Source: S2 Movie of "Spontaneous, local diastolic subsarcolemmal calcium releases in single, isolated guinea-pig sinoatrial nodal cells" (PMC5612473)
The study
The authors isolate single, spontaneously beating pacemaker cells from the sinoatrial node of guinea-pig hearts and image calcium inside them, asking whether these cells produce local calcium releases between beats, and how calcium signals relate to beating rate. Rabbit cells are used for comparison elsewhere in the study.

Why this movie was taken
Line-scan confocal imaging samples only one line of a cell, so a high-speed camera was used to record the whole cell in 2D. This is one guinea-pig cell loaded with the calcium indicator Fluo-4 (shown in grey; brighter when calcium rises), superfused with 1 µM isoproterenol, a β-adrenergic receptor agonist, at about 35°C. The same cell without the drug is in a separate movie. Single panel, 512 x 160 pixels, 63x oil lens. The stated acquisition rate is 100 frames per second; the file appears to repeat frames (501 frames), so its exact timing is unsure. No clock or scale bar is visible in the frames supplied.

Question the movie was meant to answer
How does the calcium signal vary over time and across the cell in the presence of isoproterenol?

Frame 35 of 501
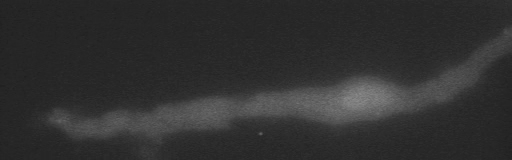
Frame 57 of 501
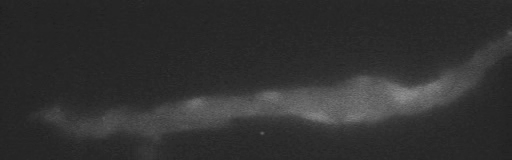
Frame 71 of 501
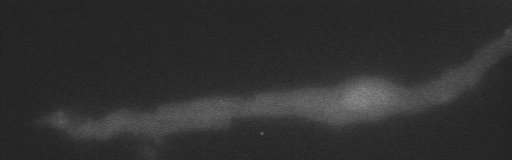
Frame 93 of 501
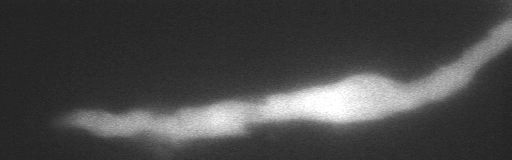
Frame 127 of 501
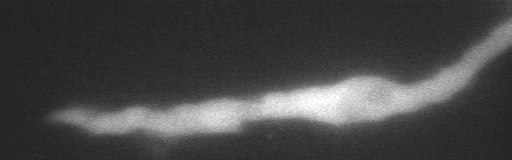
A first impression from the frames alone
Local calcium releases come before every whole-cell transient in this guinea-pig pacemaker cell. Seen: patches appear while the free tip is still dim and extended, for example at 57, 158, 197, 365, 401 and 441. They grow over about 3-9 frames before the whole cell brightens, and my notes record this before all 14 beats. Established: in rabbit pacemaker cells, late diastolic ryanodine receptor release feeds inward sodium-calcium exchange current. Inference: this guinea-pig cell has the same late diastolic release. The whole-cell view matters because a single scan line would miss many of these sites. Frames such as 57, 405 and 477 may already include the first triggered calcium, so causation is not shown.

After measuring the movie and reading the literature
Small calcium releases precede every pacemaker beat
In this one guinea-pig heart pacemaker cell, small patches of calcium lit up about 40 to 90 milliseconds before each of 14 whole-cell calcium rises, which is the result the source paper was written to report.

What cannot be tested comes first. This movie has no voltage trace, no ryanodine and no voltage clamp, so the source of the patches and any part in driving the beat are inferred.

What is seen is firm. The cell in S2 Movie beats 14 times, every 35 frames on average, about 350 ms at the stated 100 frames per second. Discrete bright patches precede half-rise of the whole-cell signal in 14 of 14 beats, by 4 to 9 frames, while the cell median is flat or falling. The count stays 14 of 14 when the threshold is doubled. The same detector finds nothing in 13 beats at 16 to 11 frames before half-rise, and patches in 13 of 13 from 4 frames before. Dark patches, which movement would give as readily as bright ones, are absent at 8 to 5 frames before, where bright ones are found in 6 to 12 of 13 beats. The free tip retracts only after half-rise in the six beats tracked.

Some results narrow the claim. At one frame before half-rise, 47 to 100% of the cell is already above threshold, so frames 57, 405, 441 and 477 probably include triggered calcium. Frames 158, 365 and 401 are the sound examples. The lead does not correlate with cycle length (rho 0.28, p 0.36, n = 13).

In the other movies the pattern repeats in 4 of 5. The same cell without isoproterenol is clean, 7 of 7. S3, S5 and S6 show an excess of bright over dark patches but with clear movement contamination. S4 shows no reliable excess, and its early patches drop from 10 to 4 of 12 beats at a higher threshold.

The best explanation is late-diastolic local release that merges into the triggered transient. Triggered release in the last one or two frames contributes, and early channel opening cannot be excluded.

It is not new. The source paper's title states it, its Results describe it for S1-S6 Movies, and Fig 7 circles the bumps in this cell. Figs 1, 5 and 6 show it by line scan, with and without isoproterenol, and S1 Fig makes the scan-line point. PMC5500000 detects such releases in eight guinea-pig cells. PMC8063038 records voltage and 2D calcium together in guinea-pig cells, and PMC3695077 does so in rabbit. Only the per-beat tally is added. The observation is real, its timing is confirmed, its mechanism is untested here, and its interest is low because it is the paper's headline.

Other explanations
1. First triggered release, rising unevenly. About 0.8 likely to contribute to frames 57, 405, 441 and 477; about 0.05 for all patches, because sites appear 4-9 frames earlier with a flat median. Against excluding it: no voltage trace. The paper warns that late LCRs merge into the transient.
2. Local release set off by early calcium-channel opening in late diastolic depolarisation. About 0.2 as a contributor; cannot be separated without voltage (inference).
3. Movement or focus. About 0.02 in S2 (still tip, no dark counterpart at -8 to -5), but it clearly affects S3-S6, and in S4 could explain much of what the detector finds.
4. Compression, noise or repeated frames. About 0.01 in S2: clean early control, growth over consecutive frames, no duplicates.

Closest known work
PMC5612473 (source, opened): same cell, same observation and interpretation. Left as new: only the 14 of 14 tally.
PMC5500000 (opened by passages): same 2D imaging; automatic LCR detection in 8 guinea-pig and 8 rabbit cells, LCR area growing toward cycle end and merging into the transient. A method paper.
PMC3695077 (opened by passages): rabbit, 2D camera with simultaneous action potentials; LCR timing linked to cycle length, which this movie does not show.
PMC8063038 (opened by passages): guinea-pig, simultaneous voltage and 2D calcium; LCRs synchronised to late diastole in firing cells. Partly the check the reader asked for.
PMC4062511 (abstract opening only): guinea-pig cycle-length variability and the two clocks.

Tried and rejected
Repeated frames: none. Movement: rejected for S2, not for S4. Noise: early control in S2 empty. Threshold dependence: none in S2 count, strong in S4. Lead against cycle length: no significant correlation in any of six movies. Search window: the first run capped leads in S1, S3, S5 and S6; widened in a check, where leads lengthened, so no drug-versus-control lead is claimed. Spontaneous versus triggered: cannot be run without voltage.

